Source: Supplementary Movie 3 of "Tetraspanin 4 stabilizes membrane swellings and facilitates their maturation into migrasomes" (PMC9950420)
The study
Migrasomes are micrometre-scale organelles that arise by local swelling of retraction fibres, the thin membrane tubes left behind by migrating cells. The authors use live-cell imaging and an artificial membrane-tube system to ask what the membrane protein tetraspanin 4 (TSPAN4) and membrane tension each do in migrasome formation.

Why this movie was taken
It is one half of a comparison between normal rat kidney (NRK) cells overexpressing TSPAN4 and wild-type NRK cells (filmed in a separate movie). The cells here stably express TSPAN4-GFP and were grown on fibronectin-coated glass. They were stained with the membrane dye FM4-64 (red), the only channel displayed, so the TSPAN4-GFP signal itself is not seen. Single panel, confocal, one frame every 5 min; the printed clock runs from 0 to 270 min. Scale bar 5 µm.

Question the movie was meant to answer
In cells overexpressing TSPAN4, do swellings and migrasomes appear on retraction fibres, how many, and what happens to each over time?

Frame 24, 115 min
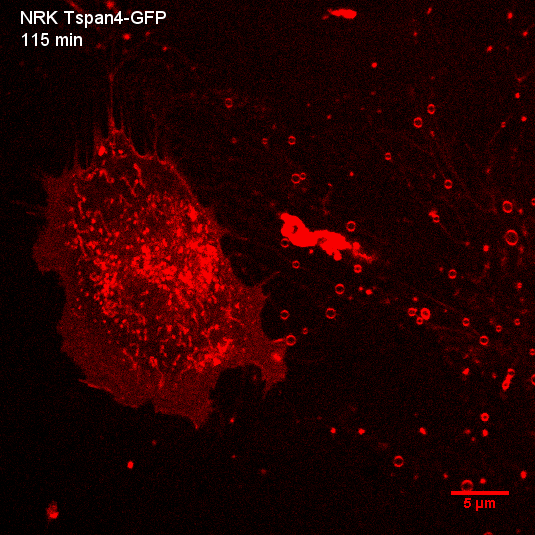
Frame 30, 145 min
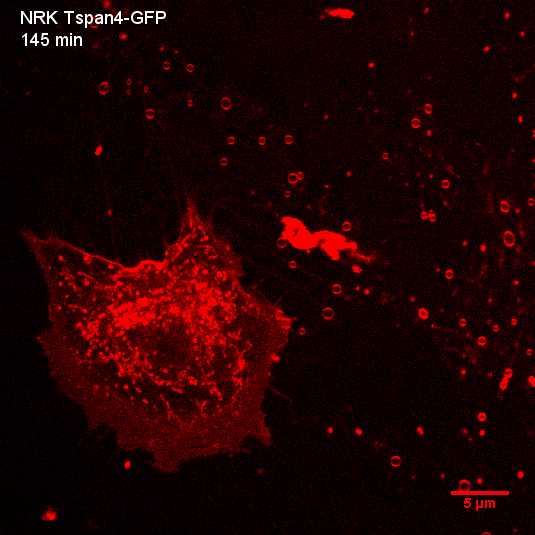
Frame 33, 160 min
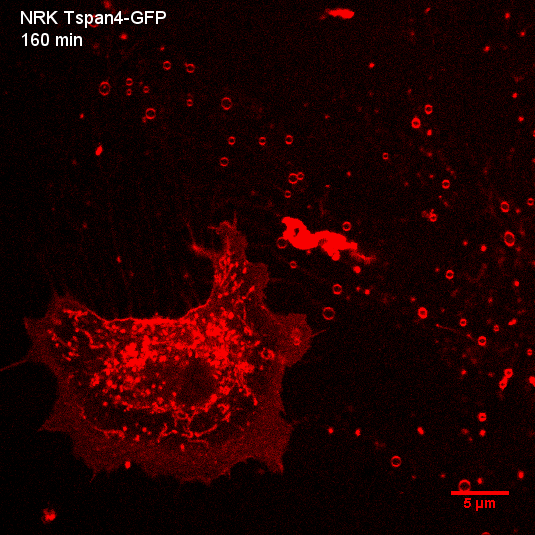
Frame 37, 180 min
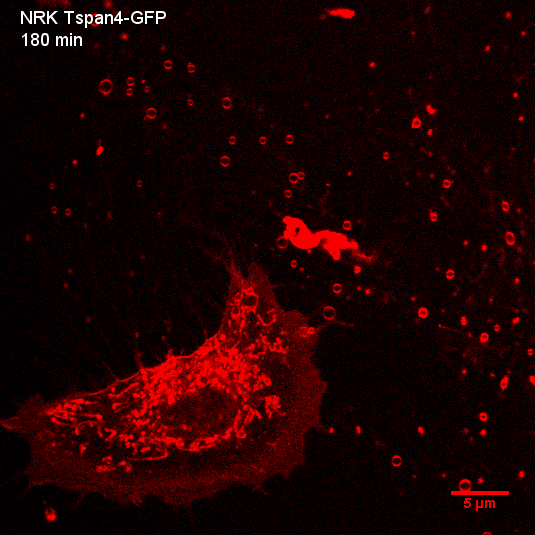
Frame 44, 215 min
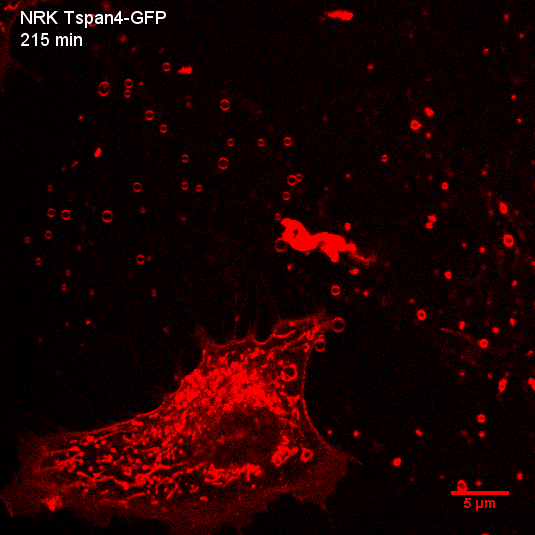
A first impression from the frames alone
Swelling follows fibre release after a variable delay, shorter on tail fibres than on later rear fibres. Seen: newly uncovered fibres are smooth and later carry rings. Part of the tail-site set appears by 125-145 min, some only 15-25 min after uncovering, whereas the crescent rear's fibres mostly swell at 180-215 min, about 45-80 min after uncovering, and the far-corner set takes over an hour. Inference: the delay may depend on how the fibre was made; the tail was already a narrow, stretched process, so TSPAN4 or lipid could have been enriched before release, or its tension may have relaxed sooner. FM4-64 cannot tell these apart.

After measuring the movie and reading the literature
Swellings on cell trails appear after variable waits
Thin membrane threads left by a crawling cell bulge only after widely varying waits, typically 40 to 85 minutes, and in this one cell eight bulges on threads from its old tail came sooner than those on its rear threads, for an unknown reason.

What cannot be tested comes first: there is one cell with one tail, its TSPAN4-GFP channel is not shown, there is no tension readout, and no other movie was timed for tail against rear.

As this cell moves off, its fibres look smooth and later carry dots, then rings. In 42 of 54 sites onset could be timed at the middle threshold; it tracked exposure (slope 0.84) with a wide spread, 10-140 min. Controls gave about 1% false onsets.

The reader's ordering is half right. Tail sites waited a median of 40 min (n=8), crescent sites 65 min (n=17). Simple tests depended on threshold (p=0.02, but 0.16 on either side), and a clustered bootstrap ran from -50 to +15 min. But these ignored sites that had not swollen. When they are kept as still waiting, the tail is faster: 43 vs 73 min, fibre-permutation p=0.018, and p=0.022 at the higher threshold, but p=0.27 at the lower. A mask that follows the narrow tail changes little. The lower threshold detects the first faint dots, so the difference may lie more in growth than in first appearance (inference).

'Later means slower' is wrong. Early lateral fibres were slowest (85 min), and delay had no trend with exposure time (rho -0.18). Three rings assigned by eye to the tail region lie on ground uncovered at 50-65 min. Early background noise may exaggerate the lateral delay.

Cause is untested here. In Movie 1, where GFP is visible, fibre GFP did not predict delay (rho 0.19, p=0.40, n=22), a small display-scaled test without a tail. I also considered a shared trigger. In Movie 3, 10 of 15 lateral and tail sites began at 110-140 min, near tail collapse, but this becomes 10 of 21 with further lateral sites. In Movie 1 an apparent independence of exposure (slope 0.09) became 0.52 +/- 0.17 with fairer site selection, though it stayed flat for fibres exposed by 80 min (0.03 +/- 0.28).

The paper shows young puncta near the cell and mature migrasomes further away (Fig. 1a), variable punctum stages (Fig. S1) and two later intervals (Fig. S2). Fig. S4 gives counts for this comparison. In what I read, it does not time swelling from release or compare fibre classes. Bulging at junctions under tension (PMC11900186) and early PI(4,5)P2 and Rab35 arrival (PMC10397319) are known reasons why waits could vary. I keep: a variable wait is real; a shorter tail wait is plausible in this cell; its mechanism is open.

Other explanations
1. Fibre origin sets the delay (tail geometry, tension or composition), about 30%. For: a check as above. Against: threshold dependence, one tail. The specific TSPAN4 version is untested in this cell. In Movie 1, which shows GFP, fibre GFP did not predict delay (rho 0.19, p=0.40; GFP/FM4-64 ratio -0.04, p=0.87; n=22). An earlier, contaminated version gave ratio rho 0.36, p=0.05 in the opposite direction (brighter, longer), and across all sites brighter GFP went with earlier clock onset (rho -0.40 to -0.47), which is confounded because older sites are included.

2. A shared event (tail release, tension jump, medium change) triggers swelling across fibres of different age, about 20%. For: in Movie 3 the tail retracts at 105-125 min, and 10 of 15 lateral and tail sites start at 110-140 min. Movie 1 first selection: slope 0.09 +/- 0.20. Against: adding six further right-lateral sites makes it 10 of 21, none of the six in that window; the lateral slope is 1.50 +/- 0.52, lateral+tail 0.59 +/- 0.20. With less biased site selection, Movie 1 slope becomes 0.52 +/- 0.17 (n=30), and only 14 of 30 onsets fall in 80-128 min. Fibre sharpness in Movie 1 fluctuates (green 8.7-13.1), so focus remains possible.

3. Detection or display artefact alone, about 5%: could lengthen early lateral delays, but not shorten tail delays.

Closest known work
Nearest: PMC9950420 (source, opened): same cells, variable times from punctum to TSPAN4 and to maturity. Left as new: time from exposure to swelling, and a possible shorter wait on tail fibres in one cell.
PMC11900186 (opened, passages): hypotonic tension rise causes bulges, over 80% at junctions. Same: mechanics and geometry decide where bulges start; differs: imposed shock, no waiting time by fibre type in the passages read.
PMC10397319 (opened, passages): PIP5K1A, PI(4,5)P2, integrin alpha5 and Rab35 arrive before TSPAN4. Same: a preparatory phase; differs: no tail/rear comparison in the passages read.
PMC7617726 (opened, one passage returned): review; no such comparison there.
PMC5674152: search hit only, not opened.

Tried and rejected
First-detection tracks alone: ring fragments and carried-over beads; replaced by fixed-site onset, and used only for the early-dot count. Delay vs final brightness: rho -0.16, p=0.30 (threshold) but 0.35, p=0.02 (half-rise). Retraction speed vs delay: rho -0.43, p=0.005 (threshold), -0.21, p=0.19 (half-rise), yet tail fibres had the slowest retraction and the shortest delay. Movie 1: first alignment drifted; threshold onset contaminated by red-labelled fibre (20 of 30 zero delays); late-window site selection gave a delay-exposure rho of -0.84, reduced to -0.46 with sites taken from all windows. My first reading, that the tail effect was not secure, ignored unswollen sites; a check moved it towards the reader.

